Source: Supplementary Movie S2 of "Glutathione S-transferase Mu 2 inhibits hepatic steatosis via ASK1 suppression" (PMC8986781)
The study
The authors change the level of GSTM2, a glutathione S-transferase, in mice and in the human liver cell line HepG2, and test how this affects fat storage, lipid droplets and ASK1-p38/JNK signalling.

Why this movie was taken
It is the control (NC, negative control) for a companion movie of GSTM2-knockdown cells. Live HepG2 cells are shown in a single panel. Green is BODIPY, here used to show lipid droplets. For the companion movie, cells were cultured 24 h, given oleic acid medium for 12 h, washed, then stained for 20 min; the control was presumably treated the same way, but its own description does not repeat this. 63x oil objective, 200 ms exposure, one image about every 15 s. The printed clock runs from 0 to 18 min 15.7 s, although the methods give 1 h of capture. No scale is stated. Red arrows are drawn on the frames; the paper does not explain them.

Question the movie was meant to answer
How do lipid droplets move in control cells, and how often do they come into contact with one another?

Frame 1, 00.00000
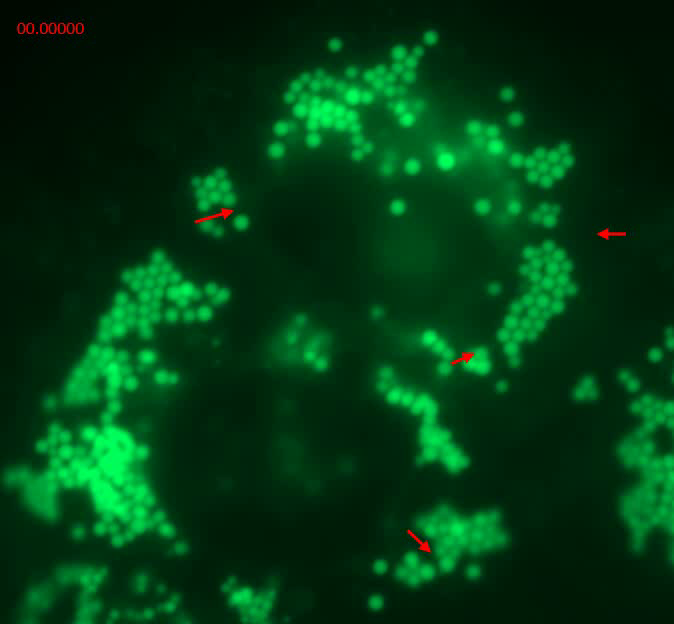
These HepG2 hepatoma cells are storing fat in lipid droplets, organelles with a neutral-lipid core under a phospholipid monolayer coated with proteins such as perilipins. In hepatocytes generally, imported oleate is activated to acyl-CoA and esterified to triglyceride in the ER, from which droplets bud and grow. Droplets then jostle in the cytoplasm, travel at times along microtubules by dynein or kinesin, and touch one another. Contact may be only tethering or crowding; true coalescence, or CIDE-protein-assisted lipid transfer, would leave fewer, larger droplets. With GSTM2 at its normal level, this control sets the baseline for movement and contact against which the knockdown will be judged.

The cells are already heavily loaded, presumably by oleic acid treatment. BODIPY, which partitions into neutral lipid, marks well over a hundred round droplets of fairly uniform size, with no giant droplet dominating. Most sit in rafts and short chains, many apparently touching, while a few lie alone. The clusters curve around large droplet-poor areas, probably nuclei and surrounding cytoplasm, though no nuclear or membrane marker confirms this. Where droplets overlap in depth they merge into bright patches, so apparent contact here is not evidence of fusion. Whether these groups are stable or exchanging members needs later frames.

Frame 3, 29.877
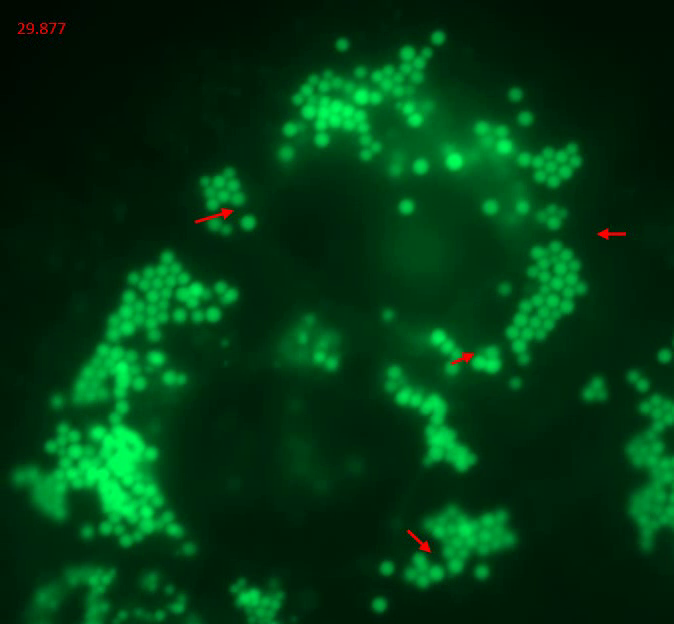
Over these 30 s the lipid droplets stay largely caged in their groups. The rafts and chains keep nearly the same neighbours and packing, including the long curved raft beside the upper droplet-poor area and the dense left-hand mass. Nearly everything shifts together by about half a droplet width, probably stage or sample drift, so only movement relative to neighbours counts as intracellular motion.

By that measure, a few solitary droplets move independently, by less than one diameter. The lone droplet below the lower tip of the curved raft edges sideways past it, and another near the bottom of the field lags behind the common shift. Such short steps fit thermal or actively stirred jostling, and I see no sustained run that would suggest motor transport.

No pair clearly joins into a larger droplet. Touching for this long without merging fits stable monolayers, with crowding or tethering probably holding the rafts together, though 30 s is too short to exclude slow lipid transfer.

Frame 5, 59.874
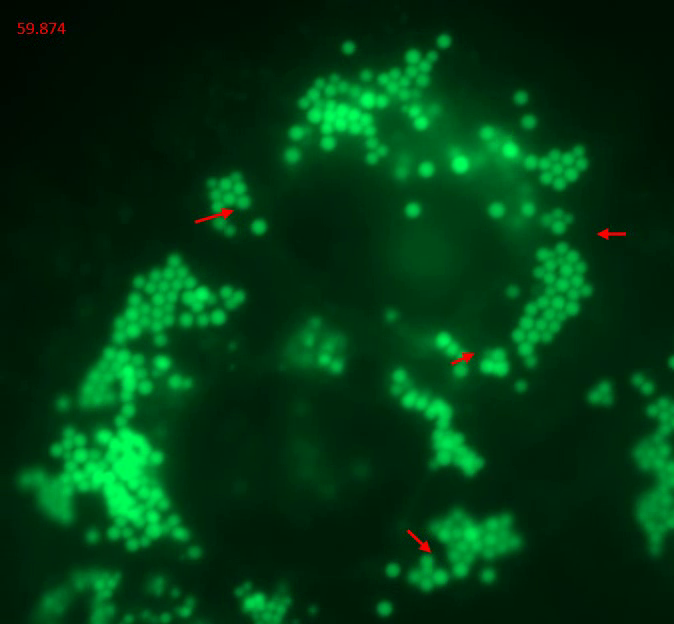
The droplet assemblies remain mechanically coherent for another 30 s. The curved raft and the dense left-hand mass drift again by about half a droplet width without visibly reshuffling, so most contacts here are persistent rather than newly made, probably through crowding or tethering.

Droplets outside the packed groups have more freedom. The small rosette of droplets above the curved raft edges toward it, so that the centres of its lowest droplet and the raft's topmost one come from about 1.7 to 1.5 diameters apart; they do not yet touch. Beside the small raft at the upper left, a solitary droplet edges away from its neighbours by roughly a third of its diameter, in the same direction over both 15 s intervals. Either could be a slow, tethered pull or merely correlated jostling, too short to call a motor run. The last droplet of the short chain below the curved raft shifts slightly toward the neighbouring cluster without joining it.

One droplet in the bright upper-right group becomes hard to resolve, but it may have moved in depth, and no clearly enlarged product marks fusion. Contact without coalescence therefore still fits best.

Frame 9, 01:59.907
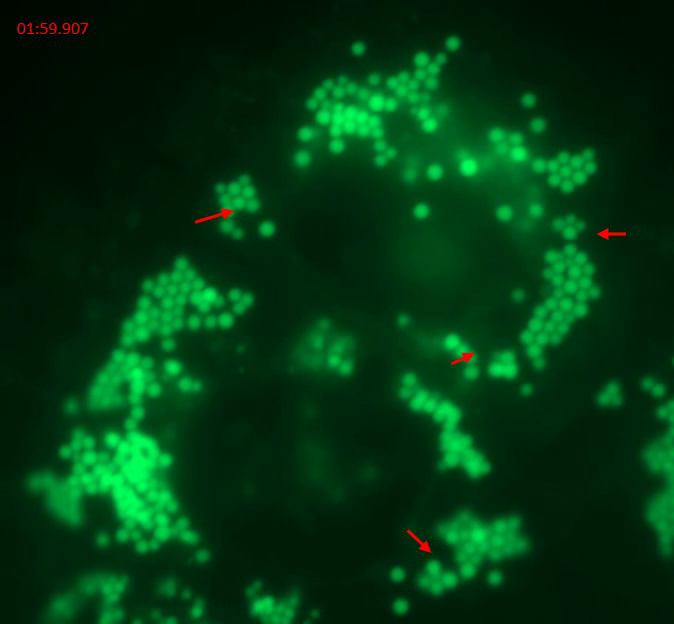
The droplet rafts remain caged for a further minute, while looser droplets move toward one another. The small rosette keeps closing on the curved raft: the centres of their facing droplets come from about 1.5 to 1.2 diameters apart, nearly touching, as the rosette moves and the raft merely follows the common shift. Passive jostling, local cytoplasmic flow or a tether could do this. The raft and the dense left-hand mass shift by a little over half a droplet width with most of the field, keeping the same neighbours. Their contacts have now lasted two minutes without visible coalescence, which favours crowding or tethering over an imminent merger.

The fastest independent mover is the lowest solitary droplet at the bottom of the field. Mostly in the last 30 s, it advances about two-thirds of a diameter beyond the common shift and narrows the gap to the lone droplet above it, but does not touch it. Stirred diffusion or a brief motor pull could do this. The small cluster below the curved raft also becomes blockier, perhaps by rotating or repacking.

In the upper-right group, a droplet near the brightest member now seems separately resolved again, so its earlier blurring was probably movement in depth, not fusion.

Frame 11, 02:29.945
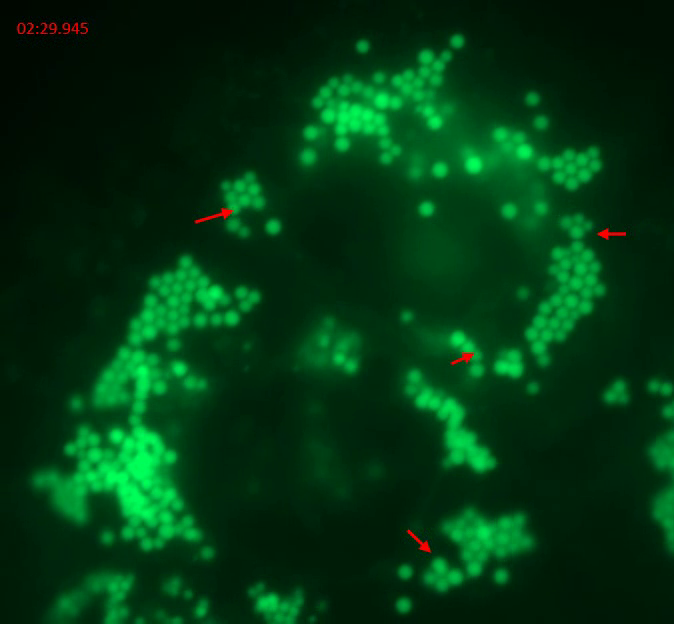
The droplet groups still hold their membership, and the small rosette now reaches the curved raft. The rosette does not follow the slight upward displacement shared by the raft and most of the field, so the remaining space between its lowest droplet and the raft's topmost one closes in the last 15 s, until their centres lie about one diameter apart and they appear to touch. Passive jostling or the cytoskeleton and cytoplasm shifting one group against the other could do this. It is a candidate new contact, with every droplet still separately resolved, so neither docking nor fusion is shown.

The lowest solitary droplet, which had advanced toward the lone one above it, now lags by roughly a third of a diameter and then partly recovers. This back-and-forth weakens the motor-pull reading and favours confined, stirred diffusion. Near the right edge, a touching pair pivots without separating, as tethered or crowded droplets could.

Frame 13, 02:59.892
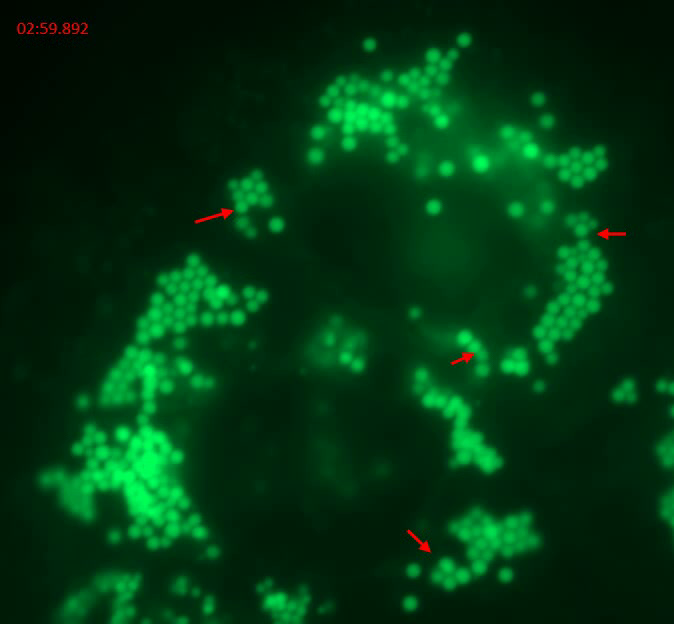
The droplet rafts stay caged for another 30 s, and most of the motion is again drift of the whole field, by about half a droplet width. In the dense left-hand mass, even the short bridging chain between groups and the ring-like arrangement in its upper part keep their neighbours. These contacts have now persisted for three minutes, probably through crowding or tethering.

The solitary droplet beside the small upper-left raft lags the shared shift by roughly a quarter diameter, which brings it closer to the neighbours it had edged away from in the first minute. That reversal argues against a steady motor run and suggests a droplet exploring a confined space or held on a loose tether. The lowest solitary droplet now departs from the drift by only about a tenth of a diameter.

The rosette and curved raft remain next to each other. The gap between them opens slightly and then narrows again without tightening further, so the candidate contact has not become docking. No droplet pair visibly merges.

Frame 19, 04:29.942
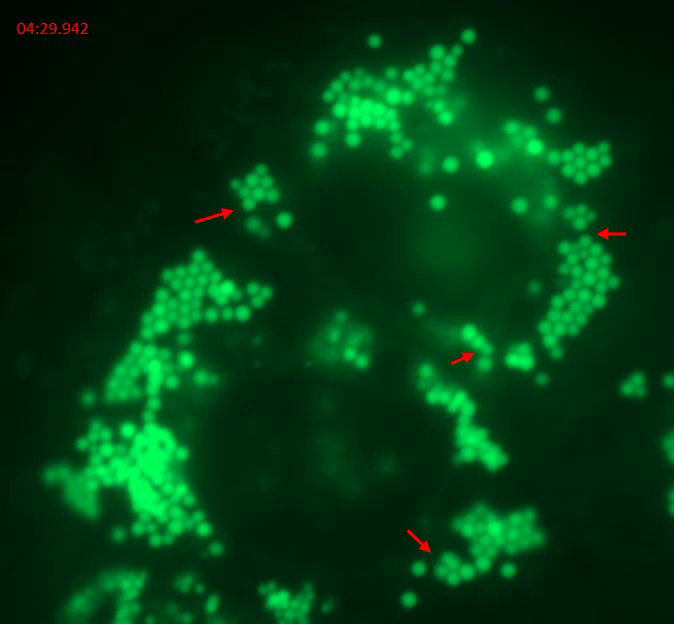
The droplets' looser contacts are reversible, while the packed rafts hold. The rosette stays close against the curved raft from about 03:30 to 04:15, then moves away in the last 15 s, leaving a clear gap. The candidate contact was therefore transient, a touch or near-touch without docking or fusion.

At the small upper-left raft, the dim pair below swings sideways early in the interval, by about half a diameter, leaving the raft's lowest droplet and edging toward the neighbouring solitary one. The pair also blurs, so it has probably moved in depth too, and its later merged outline is not evidence of coalescence. A loose tether pivoting, or local cytoplasmic flow, could produce this. In the little cluster at the lower end of the bottom mass, a dim droplet emerges from behind the uppermost member around 03:45, showing that what looked like one bright droplet was two overlapping in depth.

The trio near the right edge begins to edge outward, by about a third of a diameter beyond the drift. The lowest solitary droplet wanders again, ending nearly half a diameter behind the drift, still without directed travel. Since the curved raft and the dense left-hand mass keep their neighbours for 90 s more, crowding or tethering probably stabilises multi-neighbour packing better than single contacts.

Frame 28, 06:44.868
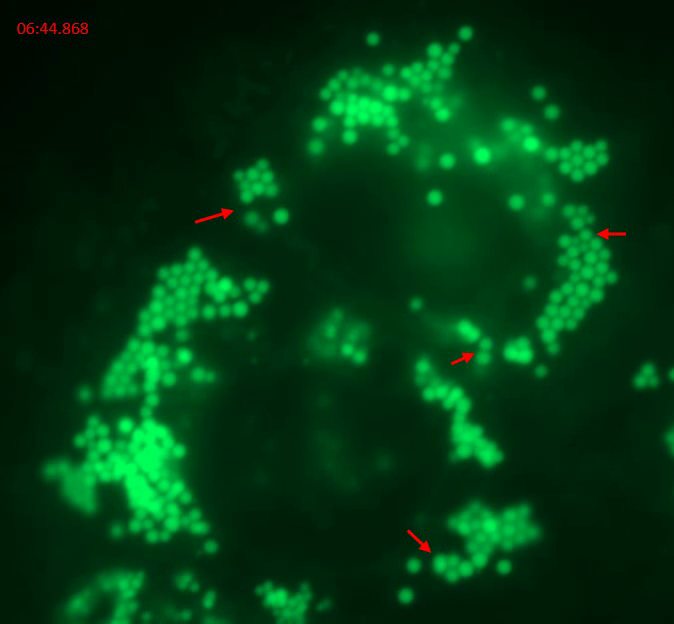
The droplets keep making and breaking loose contacts, while the packed rafts hold. The rosette comes back against the top of the curved raft by about 06:15, closing the gap that had opened; this contact is now recurrent, with every droplet still resolved and no sign of fusion. Two small groups repack. The small upper-left raft becomes slightly more compact, and in the little cluster at the lower end of the bottom mass a droplet slides from the top onto the outer neighbour after about 06:00. The two then look like one brighter body, which may be overlap in depth or the start of a merger. Multi-neighbour packing can therefore loosen too, at least in small groups.

The short chain below the curved raft splits between its second and third droplets from about 05:15, as a weak tether or simple adjacency would allow. At the same time its first two droplets draw together until their outlines overlap; they stay elongated and two-lobed, so this is close contact or overlap in depth, not a finished fusion.

The trio near the right edge moves away from the curved raft by a little over a diameter, steadily and turning as it goes. Shared cytoplasmic or cell movement is likelier than a motor run. The solitary droplets mostly follow the drift.

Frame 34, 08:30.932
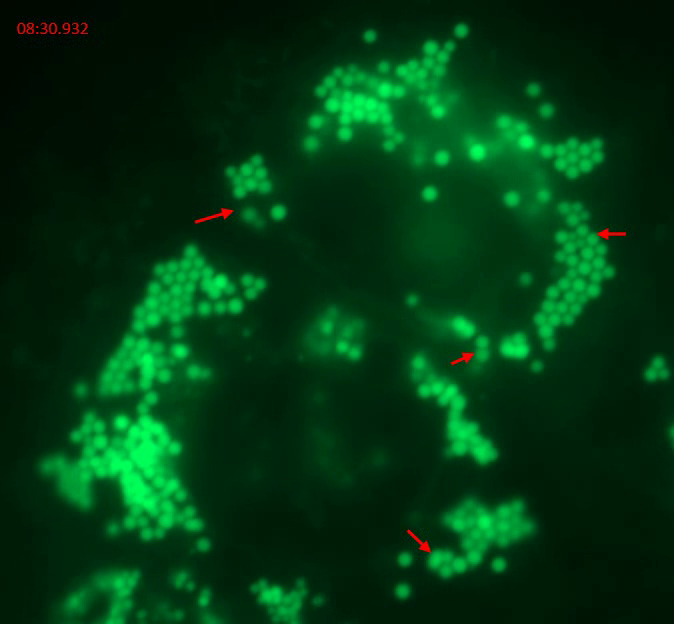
The packed lipid droplets remain caged, while looser groups shift around them. Once the common drift is discounted, the curved raft and most of the left-hand mass keep their neighbours, and no pair visibly coalesces after eight and a half minutes. The rosette stays against the curved raft, so that recurrent contact now lasts longer without fusion. The short chain below remains split and its break widens, while its first two droplets overlap a little more.

The trio near the right edge continues away from the raft by about another diameter, gradually and with its droplets together. Such slow, collective, same-direction travel, partly shared by droplets at the field's edge, fits flowing cytoplasm or a moving, perhaps separate, cell better than individual motor runs, though slow pulling of a tethered group remains possible.

The small upper-left raft and its solitary neighbour move apart only slightly, by about a fifth of a diameter, and the raft loosens a little. Near the bottom, the upper of the two solitary droplets edges about a third of a diameter away from the adjacent cluster, showing local jostling rather than capture.

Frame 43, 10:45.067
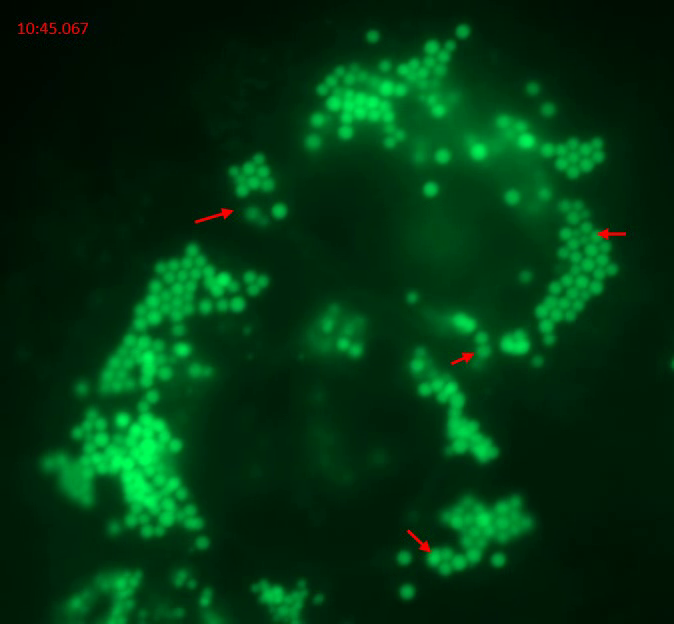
The packed droplets stay caged, and the trio at the right edge continues its slow outward travel until it is almost out of view. It covers roughly two droplet diameters in just over two minutes, in fairly even steps. In Huh-7 hepatoma cells, droplets average about 50–70 nm/s, with some runs above 180 nm/s [PMC3815211]; if the droplets here are about a micrometre across, such speeds would cross one in roughly 5–20 s. This creep of about one diameter a minute is slower and shared by the whole group, so it again fits flowing cytoplasm or a retracting or separate cell edge. The trio's host cell cannot be identified without a membrane marker.

Elsewhere, motion beyond the slight common drift is about a third of a diameter or less. The upper curved raft bows slightly outward relative to its lower tip while its droplets keep their neighbours, suggesting a cohesive but deformable assembly. The rosette stays beside it, with a slight loosening, and the short chain remains split. The small upper-left raft edges back toward its solitary neighbour, again reversing rather than travelling. In the little cluster below the bottom mass, the brightened outer body looks two-lobed around 09:30–09:45, so overlap in depth fits it better than fusion. These control droplets thus continue to combine lasting contact with little or no coalescence.

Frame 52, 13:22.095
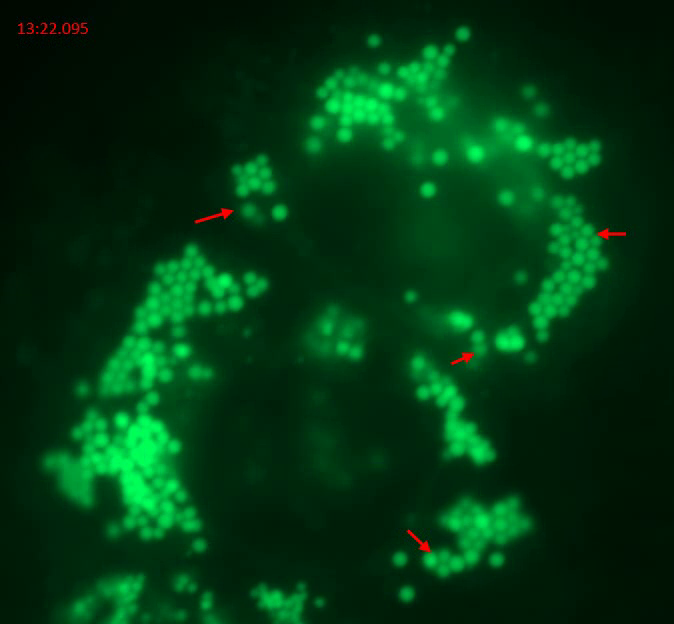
The droplet-bearing cytoplasm around the upper droplet-poor area begins to deform as a connected material. The curved raft, which had edged outward until about 11:15, reverses and moves inward by roughly three-quarters of a droplet diameter, about half of it after 12:45, while the left-hand mass barely shifts. The rosette travels with the raft, and the small cluster below the raft's tip follows by about half a diameter, so the displacement is graded rather than uniform drift. Local cytoskeletal contraction, cytoplasmic flow or slight retraction of the cell edge could produce this; independent motor runs would not readily move so many droplets together. The raft keeps its packing, again appearing cohesive but deformable.

The rosette remains against the top of the raft, so that contact has now lasted about seven minutes with its droplets still separate. The larger, hexagonally packed group beyond the rosette moves less, so the space between it and the raft narrows. At the upper-left raft, the dim pair edges away from its solitary neighbour by about a quarter diameter, another loose rearrangement. The departing trio has left view. No pair visibly coalesces, so contact without fusion persists beyond 13 minutes.

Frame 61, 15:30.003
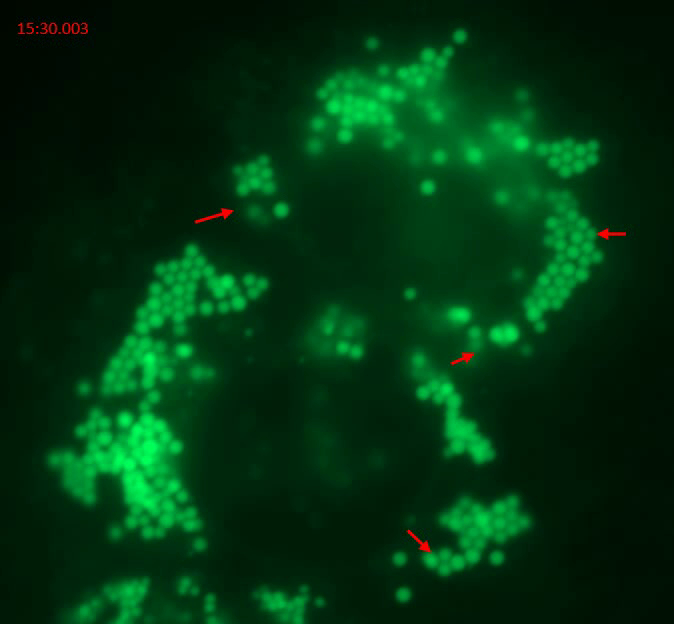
The upper droplet region keeps drawing inward, strengthening the earlier case for collective cytoplasmic movement. The curved raft and the rosette attached to it shift steadily by about two-thirds of a droplet diameter toward the droplet-poor area, and the small cluster below the raft's tip by slightly more. The uppermost solitary droplets edge down by about a third, while most of the left-hand mass stays put except for a slight inward shift at its outer lower margin. Such graded, convergent motion does not fit uniform drift; actomyosin contraction or partial cell-edge retraction could cause it, though neither is labelled. The top group and the rosette also blur while other groups stay sharp, so this part of the cell is probably moving in depth.

Outside the bright upper-right group, a loose pair of droplets turns as it moves inward; its lower member travels a little over a diameter, nearly half of that in the last 30 s, while remaining beside its partner. At the upper-left raft, the dim pair reverses toward its solitary neighbour and fades, probably moving in depth. In the short chain, the first two droplets now overlap almost completely but still give an elongated outline. The hexagonal group's distance from the raft shrinks further, packed rafts keep their neighbours, and I see no clear fusion.

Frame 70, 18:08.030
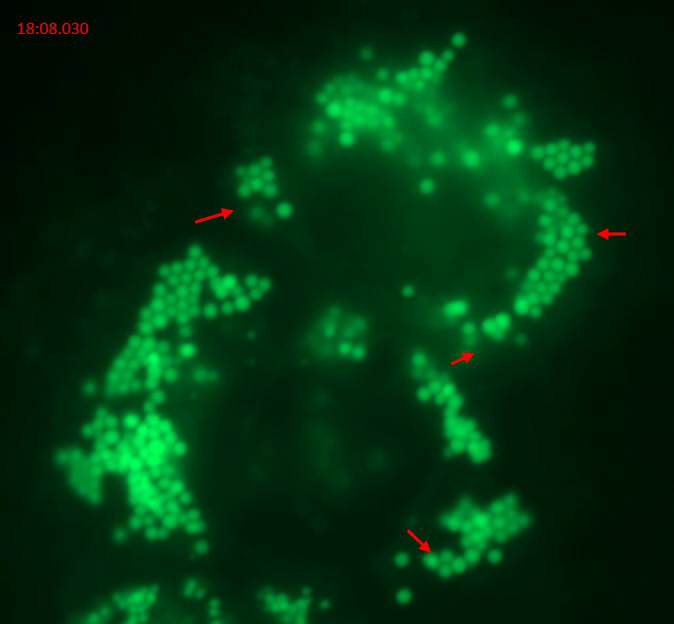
The cytoplasm holding the droplets keeps drawing inward, now from both sides. The curved raft, with the rosette still against its top, moves gradually toward the droplet-poor area by about a full droplet diameter. The outer margin of the left-hand mass shifts the opposite way by up to half a diameter, at a steady rate through the interval. The central and lower groups barely move, so neither stage drift nor a uniform scale change explains this. The top group loses focus further, and one solitary droplet above it sinks toward it by nearly a diameter. Slow actomyosin contraction, partial edge retraction or cell rounding remains likely, perhaps as a response to imaging, though none is labelled.

Contacts change mostly at the edges of groups. After about 17:00 the raft's lowest droplet swings up beside the raft's tip, while the bright cluster below turns and comes slightly closer. The loose upper-right pair travels inward by about another diameter, until its lower droplet almost reaches the bright group without clearly touching it. Most packed neighbours remain unchanged and no pair clearly fuses, so over 18 minutes these control droplets combine durable rafts with reversible edge contacts, without evident coalescence.

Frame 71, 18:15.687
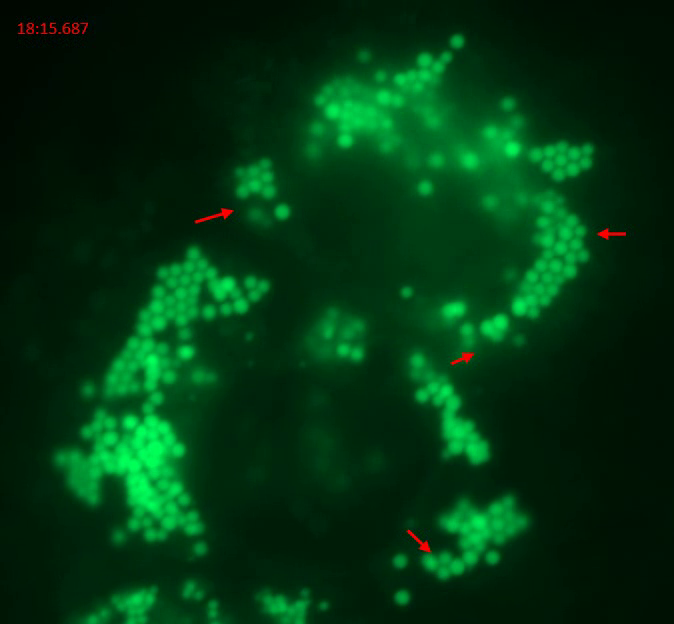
The lipid droplets do not visibly rearrange in these last 8 s. Rafts, edge clusters and solitary droplets all shift together by less than a fifth of a droplet diameter, as sample or stage drift would produce, so this step adds nothing to the case for inward cytoplasmic movement, which is too slow to show over so short a time. The rosette remains against the top of the curved raft, the droplet that swung up beside the raft's tip stays there, and no pair merges.

Over the whole movie, these control droplets move mainly by confined jostling and slow collective displacement. Contacts in the large rafts almost all last, while those at edges and in small groups can form, break or repack. Stable monolayers, with crowding or tethering, could probably allow this contact without coalescence. Movement in depth hides some contacts, and slow lipid transfer remains possible, least excludably in pairs that end up overlapping. Whether GSTM2 influences any of this requires the knockdown movie and counts across many cells.

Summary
HepG2 cells store fat in lipid droplets, whose monolayer coats let neighbours touch without necessarily merging. BODIPY shows many similar-sized droplets in packed rafts, chains and as singles. In the first 2 min most motion is shared drift and the rafts keep their neighbours, but the small rosette steadily approaches the curved raft. It first touches at about 02:30, parts at 04:30, returns by about 06:15 and still adjoins the raft at 18:16. From about 03:15 a dim pair swings away from the upper-left raft. From about 05:15 the short central chain splits, while its first two droplets draw together until they overlap. After 06:00 a droplet in the small bottom cluster slides from one neighbour onto another. A trio at the right edge starts to creep outward before 04:30 and is out of view by 13:22. From about 11:30 the curved raft moves inward by more than two diameters in all, and the outer left-hand mass also moves inward by a smaller amount. No coalescence is evident.

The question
Partly answered. Droplets move mainly by confined jostling and slow group displacement: followed automatically, a typical droplet shifts about 0.04 diameter per frame relative to the field, and 99% of linked steps stay under about a quarter. No sustained fast run appears. Contact is common, and at least 97% of the raft-neighbour pairs that could still be followed at the end remain neighbours. Loose contacts form, break or repack. The rosette joining the raft, the pair leaving the upper-left raft, the chain splitting and the bottom cluster repacking show this best, and the unexplained arrows point at or near these same four places. I cannot give a contact rate, because overlap in depth mimics contact and 15 s sampling misses brief encounters. Fusion cannot be excluded in overlapping pairs. The bright body in the bottom cluster looked two-lobed again around 09:30–09:45, and the chain's upper pair stays elongated, which favours overlap. One field cannot represent all control cells.

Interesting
First, droplets of nearly equal size pack hexagonally, often in what looks like one layer. Adhesion, tethers or confinement could cause this. The packing is clear, the cause is not. Confocal z-stacks with perilipin, ER and microtubule labels, plus perilipin depletion, would help.

Second, the curved raft from about 11:30, and the outer left-hand mass from about 12:30, draw inward while the lower groups stay put, and the top group gradually blurs while others stay sharp. The cell may be contracting or rounding, possibly from light stress. I am fairly sure of the movement, unsure of the cause. Membrane and actin markers, lower light doses and blebbistatin would test it.

Third, droplets show no sustained long-range runs, although droplets in Huh-7 hepatoma cells average about 50–70 nm/s along microtubules [PMC3815211]. Crowding after oleate loading may restrict motor transport, though 15 s sampling could hide short runs; my confidence is low to moderate. Imaging several frames per second at different oleate doses, with and without nocodazole, would test it.

